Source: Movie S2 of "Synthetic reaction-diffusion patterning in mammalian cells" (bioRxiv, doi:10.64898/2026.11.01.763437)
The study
The authors build synthetic signalling circuits in cultured human cells and test how cells in a confluent layer behave when a short-range activating signal is coupled to a longer-range inhibitory one. In Circuit 1, BMP4 signalling drives production of BMP4 and Activin; Activin signalling drives Smad6, which inhibits BMP signalling.

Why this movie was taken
It is the control for the full circuit (Movie S1). Monoclonal Circuit 1 cells (AD-293 or U2OS derived; the text does not say which) were held off with the BMP4 inhibitor Noggin, which was washed out before filming. Saturating A83-01 blocks Activin signalling, leaving only the BMP4 self-activation arm. Palbociclib limits division; TMP stabilises the reporters. Red is nuclear H2B-mCherry, reporting BMP4 (BRE) activity; green is nuclear H2B-mCitrine, reporting Activin (ARE) activity. Single merged panel, fixed intensity ranges matching Movie S1. One image every 1.5 h, up to 60 h; clock printed. Scale bar 500 µm.

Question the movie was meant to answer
Without the Activin arm, how does reporter activity change over time, and how is it distributed across the field?

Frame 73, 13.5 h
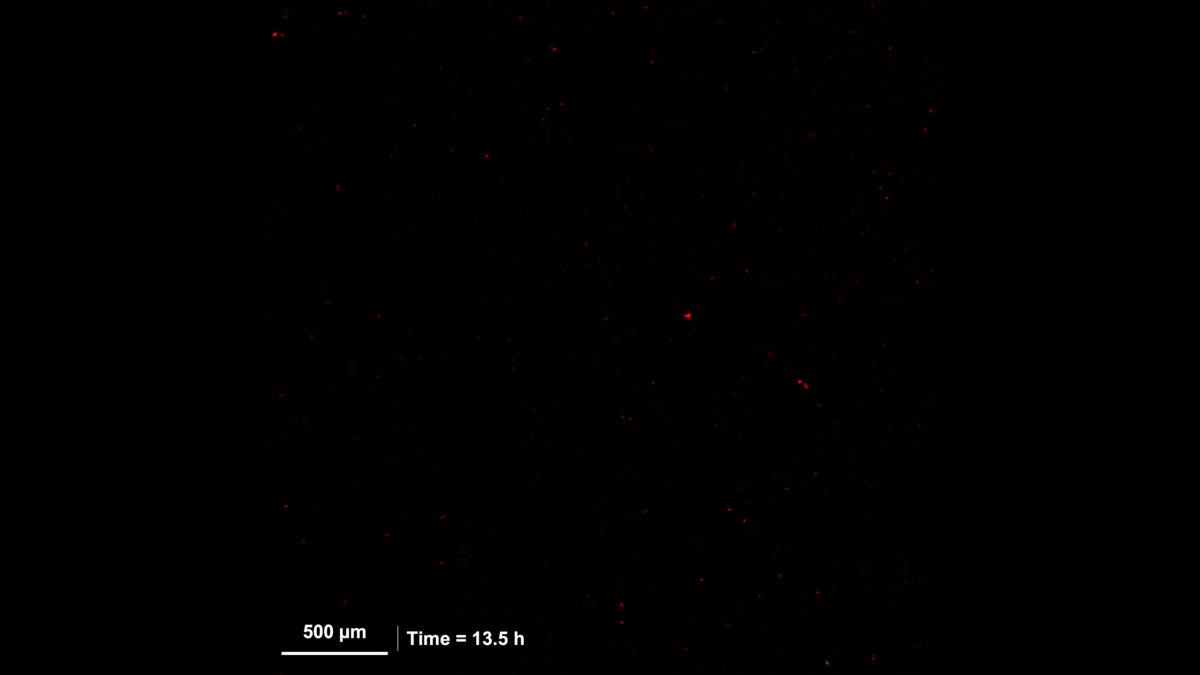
These human cells carry a synthetic circuit in which BMP4 promotes its own production. BMP4 released by one cell binds receptors on itself and its neighbours, and phosphorylated Smad1/5 then enters the nucleus with Smad4 and acts on the BRE. In Circuit 1 this drives more BMP4 and also Activin, which normally signals through Smad2/3 to induce Smad6 and restrain the BMP response. Here A83-01 blocks the Activin receptor kinases, so cells may still secrete Activin but should not respond to it. The experiment therefore asks what self-activation does without its inhibitor: stay local, form spots, or spread through the layer.

At 13.5 h the loop is barely engaged. On the scale matched to Movie S1 the layer is almost dark, and only brightening reveals many weakly H2B-mCherry-positive nuclei scattered singly or in small groups, with a few much stronger ones. No large BMP-active domain has formed. Such uneven activity in a monoclonal line probably reflects noisy expression or uneven local BMP4, and stable H2B reporter may also include signal made earlier. H2B-mCitrine marks only about three spots, consistent with effective Activin blockade; these could be rare escaping cells or autofluorescent debris.

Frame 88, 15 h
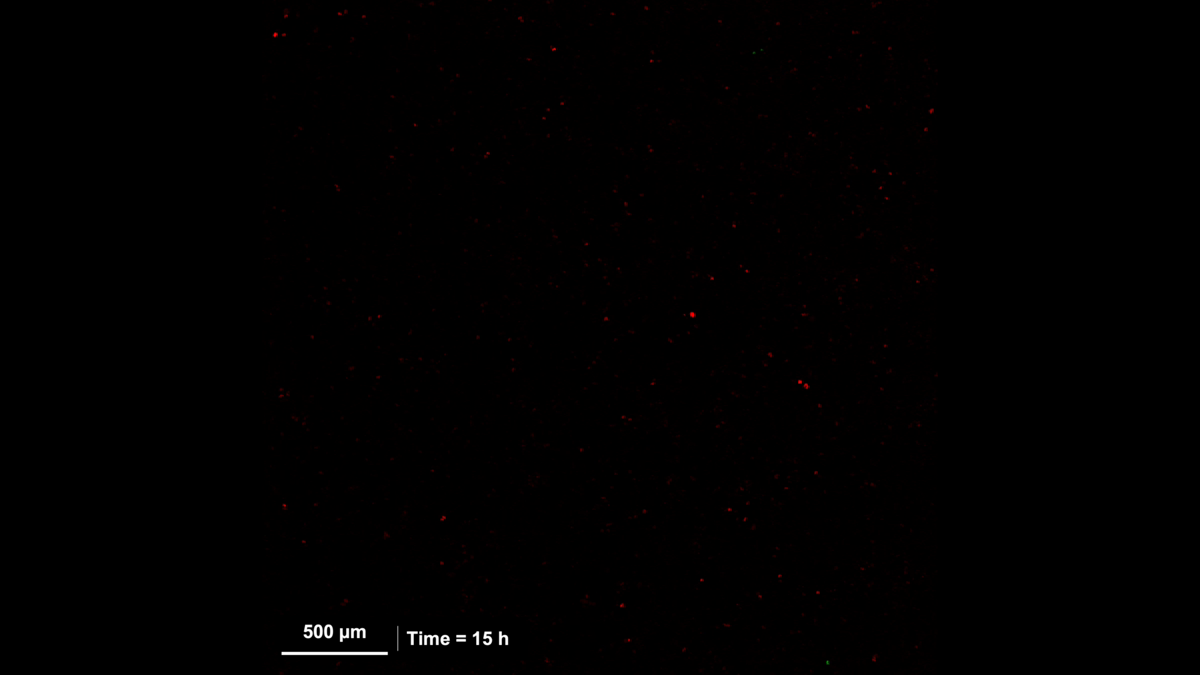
More cells are now switching on the BMP response, and they do so throughout the layer rather than outward from one source. Many nuclei that were undetectable at 13.5 h now carry faint H2B-mCherry, often between already positive cells and most densely toward one side of the layer. Division cannot readily explain so many new positives in 1.5 h, particularly under palbociclib, so these are probably existing cells crossing the detection threshold as BRE-driven reporter accumulates. Because transcription, translation and mCherry maturation take time, the signalling behind them likely began hours earlier.

The few strongest cells did not brighten in step, and some look dimmer, which argues against a simple illumination change. They also have no obvious halo of newly active neighbours, so they do not yet look like organising centres. Widespread low-level BMP4 feeding the loop fits better, though the rise is still small on the Movie S1 scale. H2B-mCitrine stays at the same few spots, so Activin signalling has not followed.

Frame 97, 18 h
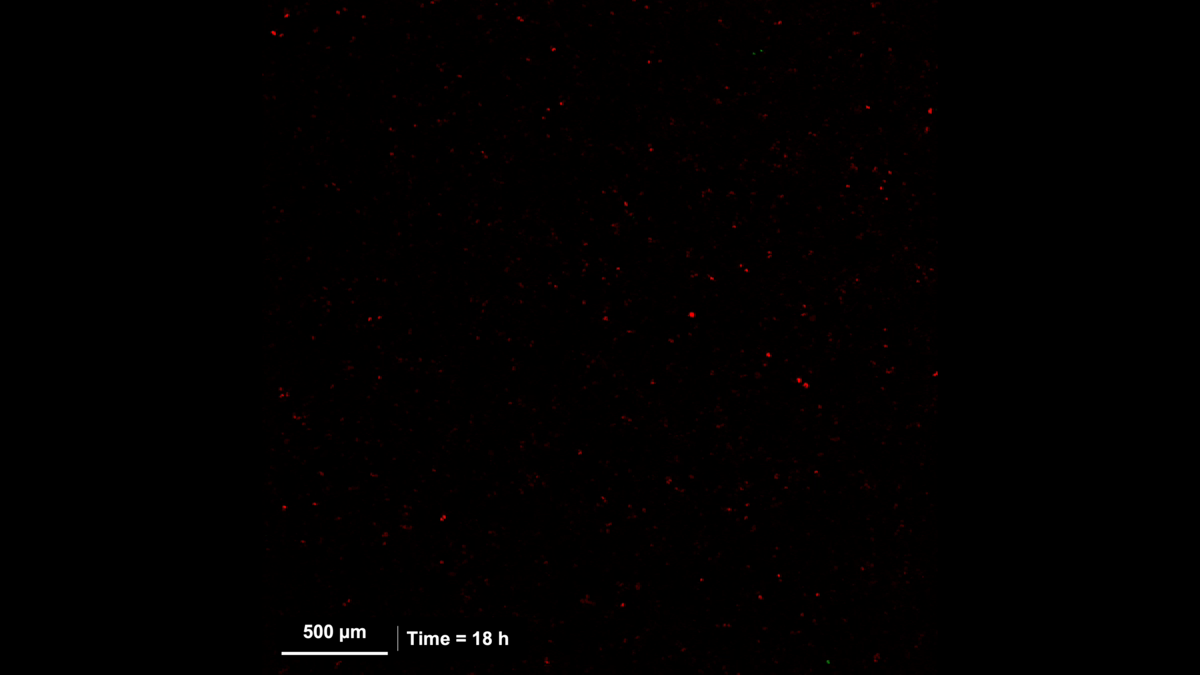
Cells across the layer are building up their BMP response, each at its own pace. Most nuclei that were faintly H2B-mCherry-positive at 15 h are brighter in nearly the same places, and many more are now visible at the recorded intensity, so the rise comes mainly from resident cells making more reporter, not from migration or division. A few barely detectable cells have become clearly strong, while others gained little, perhaps reflecting differences in BMP receptor level, circuit expression or local BMP4.

Several of the stronger cells now brighten too, so their failure to keep pace at 15 h looks temporary. Newly visible cells still lie scattered or in small groups, with no ring of activation around the brightest ones, which continues to favour BMP4 shared across the layer. TMP-stabilised reporter would accumulate even under steady BRE activity, so this rise alone does not prove that self-activation is accelerating. H2B-mCitrine remains at the same few spots, consistent with continued Activin blockade.

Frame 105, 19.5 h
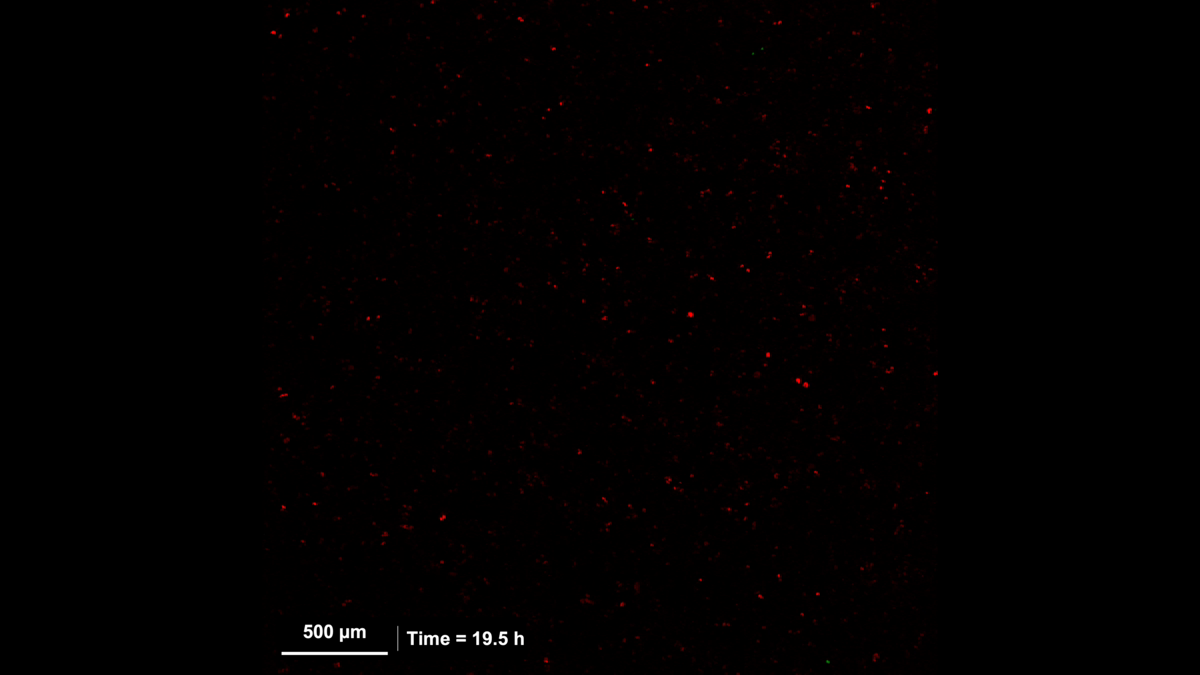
The BMP response keeps building, by about a quarter in this single 1.5 h step, and both halves of the layer take part equally. The half that was already richer in H2B-mCherry adds more signal in absolute terms, but in proportion the poorer half gains just as much (27% against 24%). Scattered cells and small groups strengthen in place, faint nuclei now show between them, and the few nuclei that dim are equally common on both sides. An equal proportional gain suggests that cells everywhere run the same loop from different starting levels, perhaps because local cell density or early BMP4 differed, rather than that shared BMP4 is favouring one side.

The strongest cells gain only a little and still have no ring of activated neighbours. Their stable reporter may mostly record earlier signalling, so brightness need not identify the cells secreting most BMP4 now. One interval cannot separate steady accumulation from accelerating feedback.

The established H2B-mCitrine spots persist, with perhaps one very faint addition beside a BMP-active cell. Without persistence, it is not evidence that Activin signalling has escaped A83-01.

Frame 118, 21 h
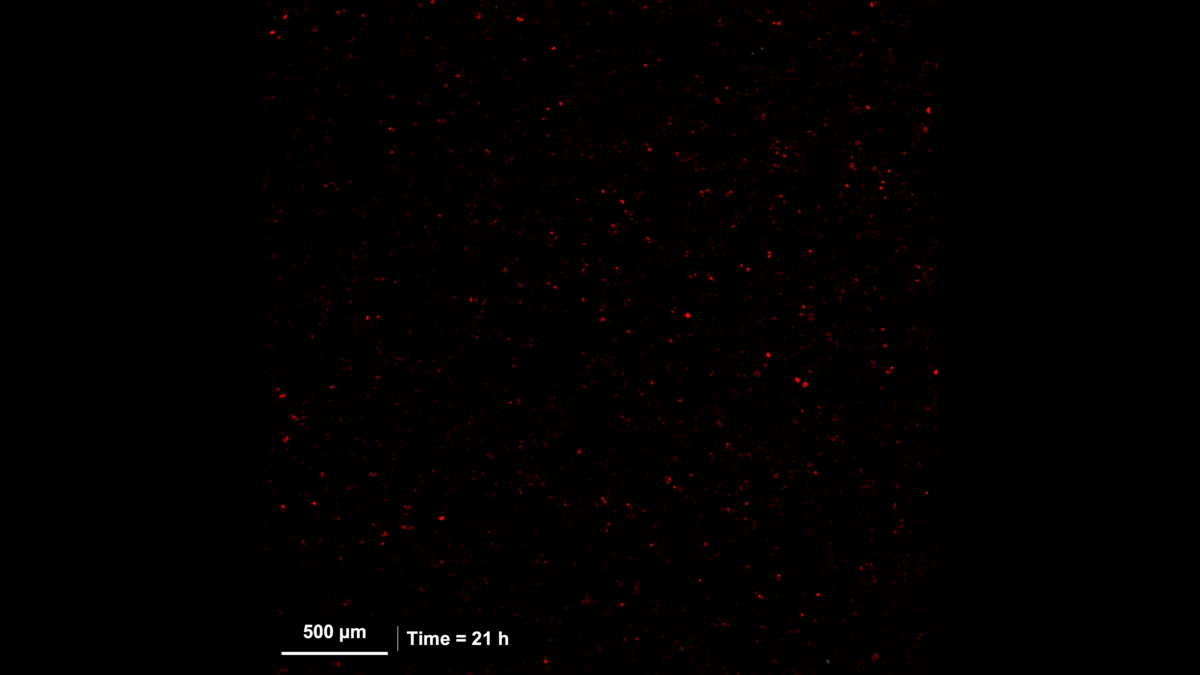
The BMP response rises again by about a quarter, and both halves of the layer keep the same pace. In the poorer half several H2B-mCherry nuclei strengthen in place, including a small group near the edge, while faint nuclei fill in between brighter ones elsewhere. The richer half gains more in absolute signal but no more in proportion, so the two sides still differ in starting level rather than in how they respond.

In the richer half, a loose cluster of weakly positive cells brightens together, several members at once and with no dominant cell at its centre. Neighbours sharing locally secreted BMP4 could do this, as could related cells with similar circuit expression. The strongest cells gain only slightly and still lack a ring of activated neighbours, so distributed activation remains the better reading. Continued accumulation of stable reporter could still explain the gain without accelerating feedback.

The faint H2B-mCitrine spot beside a BMP-active cell has persisted, making random noise less likely. It remains isolated and weak, so Activin signalling still appears broadly blocked.

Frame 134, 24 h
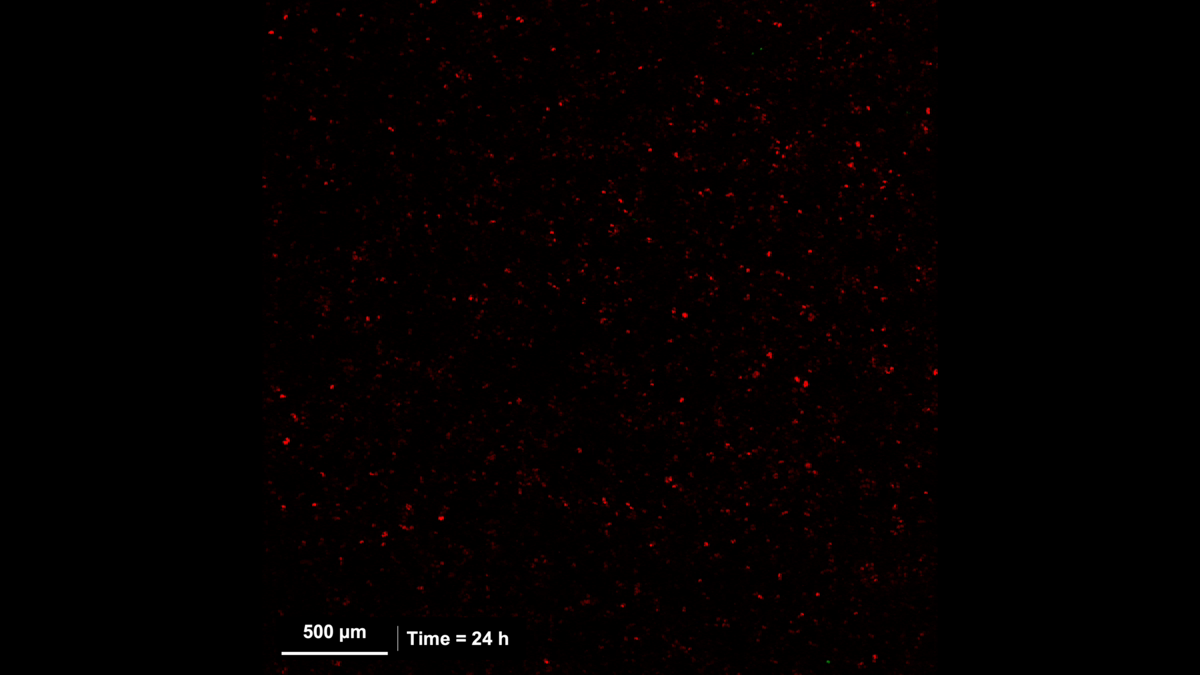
Cells throughout the layer are strengthening their BMP response, and the activated population is broadening. Over these 3 h many faint H2B-mCherry nuclei emerge between established positives, while the loose clusters in the richer half fill in and brighten. Small groups also appear in the poorer half, so the lag there was in timing or strength rather than an inability to respond. Most of the gain comes from weak or previously undetected cells, while the strongest change little, as expected if BMP4 is widely shared and more cells are joining the loop. Continued accumulation of stable reporter could still contribute.

One broad, dim nucleus in the richer half becomes compact and bright. Chromatin condensation could concentrate its H2B reporter, so this need not be a jump in BRE activity.

The faint H2B-mCitrine spot beside a BMP-active cell is no longer distinguishable, weakening the case for Activin escape. The few remaining spots do not increase as BMP activity spreads, consistent with continued A83-01 blockade.

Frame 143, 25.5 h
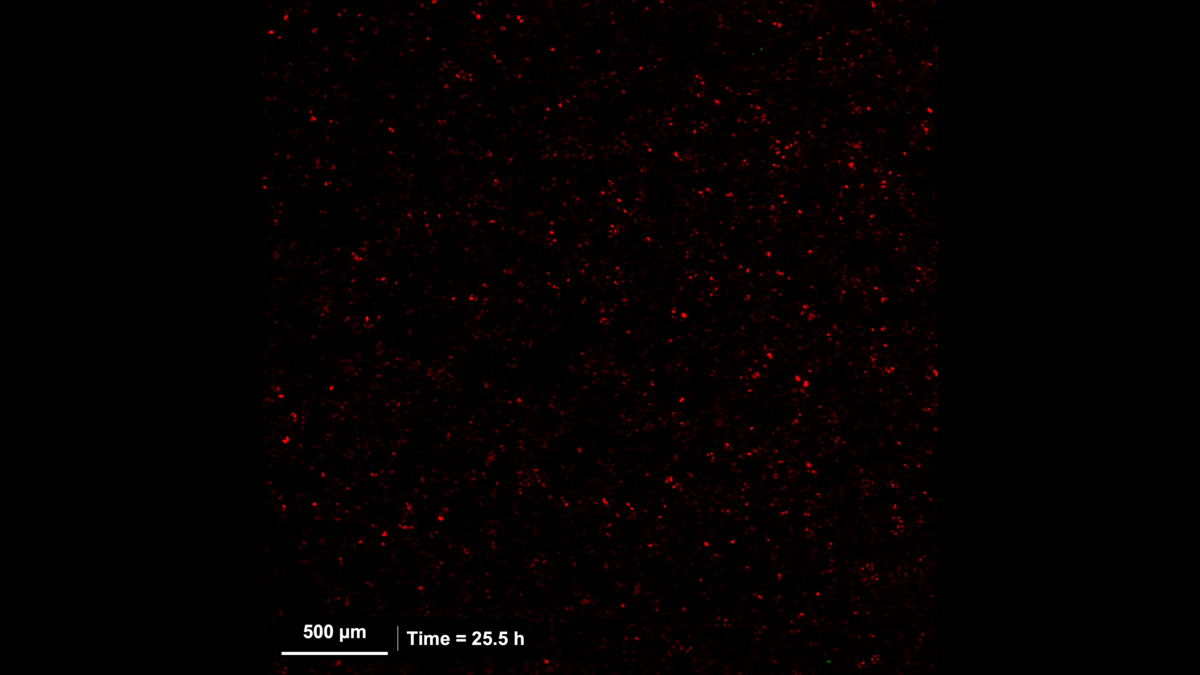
Cells already committed to the BMP response keep accumulating H2B-mCherry, while more weak responders appear between them. The layer gains about a quarter in this single step, again in both halves, and each 1.5 h step now adds several times more signal than the steps near 15 h did. Loose groups fill in as several neighbours strengthen together, with no front advancing from the brightest cells. A constant BRE response feeding a stable reporter would add similar amounts each step, so the growing steps suggest that BMP signalling itself is rising, as self-activation predicts. Recovery from residual Noggin could contribute.

The nucleus in the richer half that had become compact and bright loses its sharp core and spreads into a wider, irregular and dimmer patch in the same place. Its total reporter is not lost, so this is neither BMP shutdown nor cell death. The cell probably rounded up and then either divided, despite palbociclib, or flattened again. A few other bright nuclei also dim.

H2B-mCitrine remains limited to the few isolated spots, apart from one barely detectable possible addition, so Activin signalling still appears blocked.

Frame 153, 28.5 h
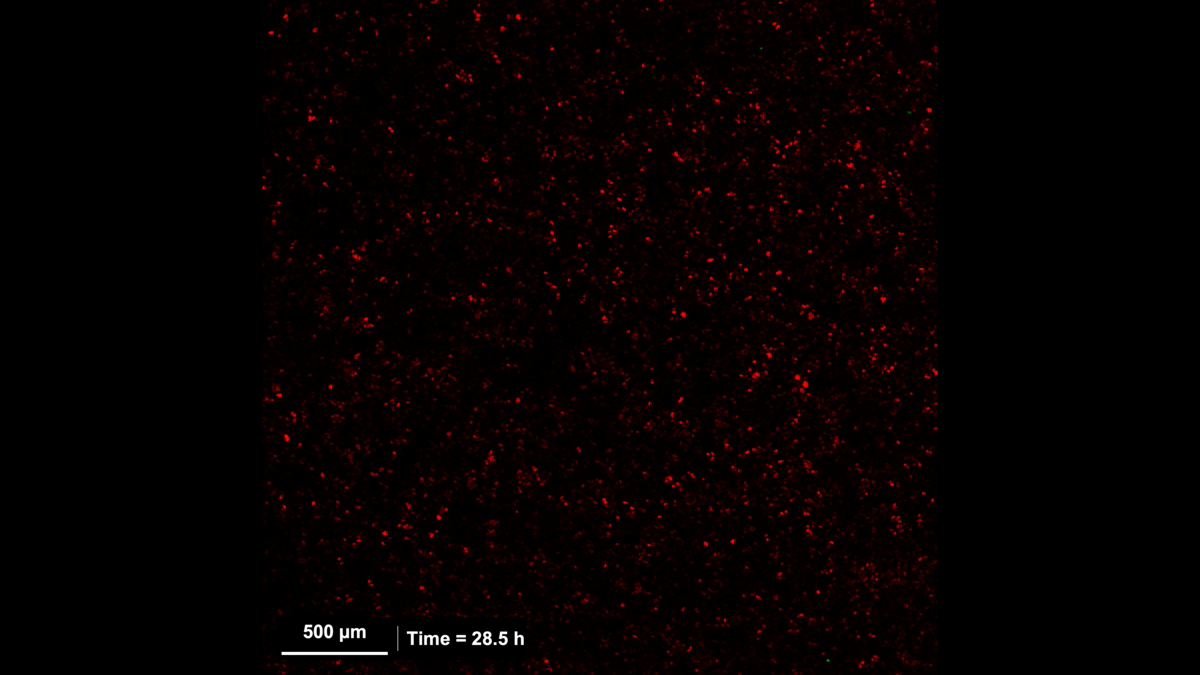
The BMP response is becoming a property of the whole layer rather than of scattered cells. Over these 3 h many weak H2B-mCherry nuclei emerge or strengthen between established positives in both halves, so the gaps between loose groups shrink. The rise continues through the interval, and most of the added signal again comes from resident weak responders. That fits BMP4 accumulating and being shared as more cells join the loop. Stable reporter contributes to the build-up, but the still growing steps are hard to get from BRE activity that is merely steady.

Beside one strong pair in the richer half, two dim neighbours brighten. Local BMP4 could explain this, but similar gains occur far from any strong cell, so the pair is not clearly an organising centre. Another nucleus in that half loses its compact bright core and spreads into a broader patch without losing total reporter, which points to rounding followed by division or reflattening rather than BMP shutdown. Some patches remain poor in signal, perhaps because cells there are sparse or respond late.

H2B-mCitrine stays at about three isolated spots, so Activin signalling still does not follow the BMP rise.

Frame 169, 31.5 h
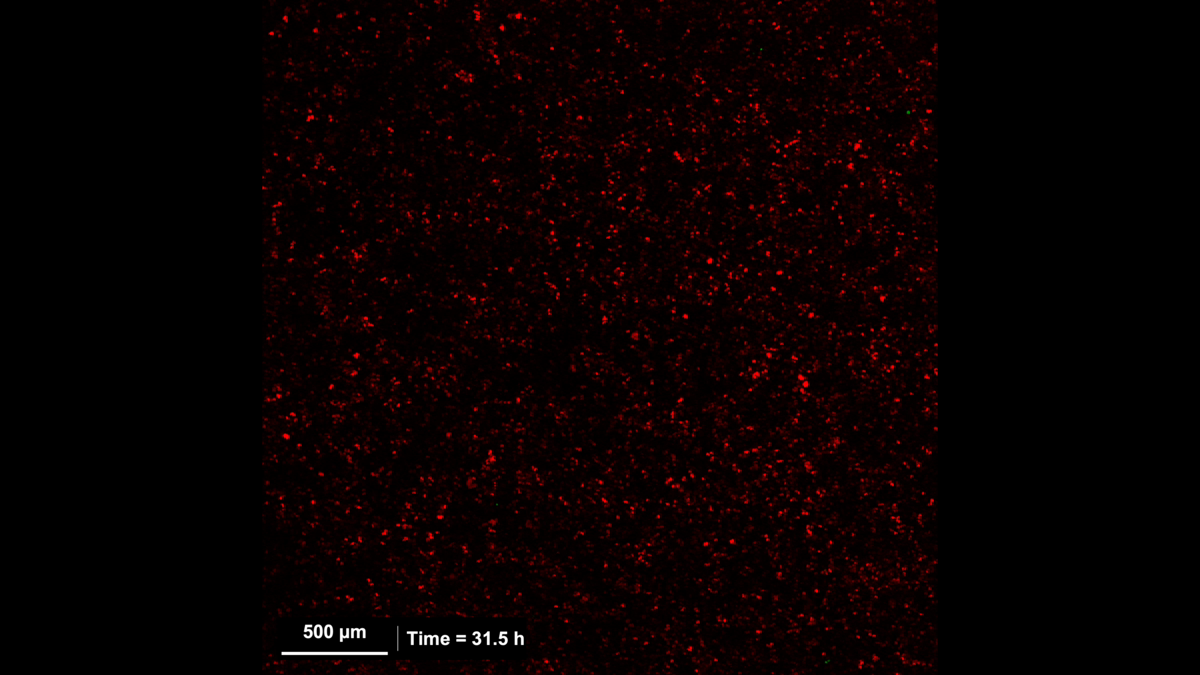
The layer's BMP response keeps rising through both imaging steps, and the widely distributed weak responders now contribute much of the signal. H2B-mCherry strengthens in place in many dim nuclei, and new faint ones appear between them in both halves. The second step is larger than the first, so the response is not yet levelling off. Individual cells that were faint at 24 h now add several times more reporter per step than they did then. BRE activity is therefore probably rising inside each cell, as BMP4 self-activation without its brake predicts, and stable reporter under a constant response does not easily explain it.

The strong pair persists without a growing ring of active neighbours, while another strong nucleus nearby shrinks and dims, perhaps through cell loss or a change in cell shape. A small gap near the middle of the layer stays almost dark despite active cells all around it. Shared BMP4 should reach that far, so cells there are probably sparse or poorly responsive.

One H2B-mCitrine spot brightens and another faint one appears, but they remain isolated, so Activin signalling still looks broadly blocked.

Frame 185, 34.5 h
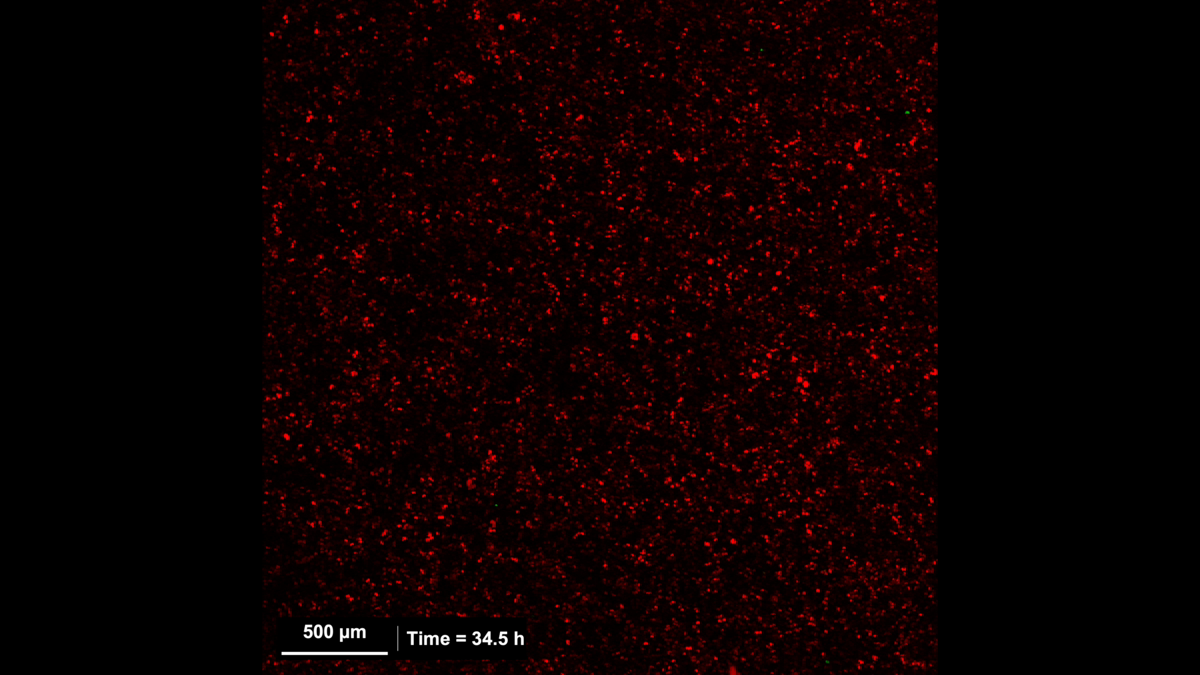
The BMP response is strengthening in the remaining weak responders, so differences between cells count for less across the layer. Over these 3 h the layer's H2B-mCherry rises by about 40%. Faint nuclei strengthen in place and many more fill the spaces between them in both halves, with two steps of similar size, the second slightly smaller. Both steps are still about twice those near 24 h, as expected if BMP4 feeds its own production, but they no longer show clear acceleration within the interval.

The strongest cells add little, and only about one bright nucleus in forty dims noticeably. The strong pair persists without a halo. One strong, compact nucleus that had held its place for hours near the middle of the layer shifts by almost 90 µm while the cells around it stay put. It is probably motile, or rounded and loosely attached, which would make it a poor fixed source of BMP4. The dark gap near the middle narrows as faint nuclei appear along its margin, so some cells there were probably late rather than unresponsive.

H2B-mCitrine remains at about four isolated spots, with no sign that Activin signalling is following the BMP rise.

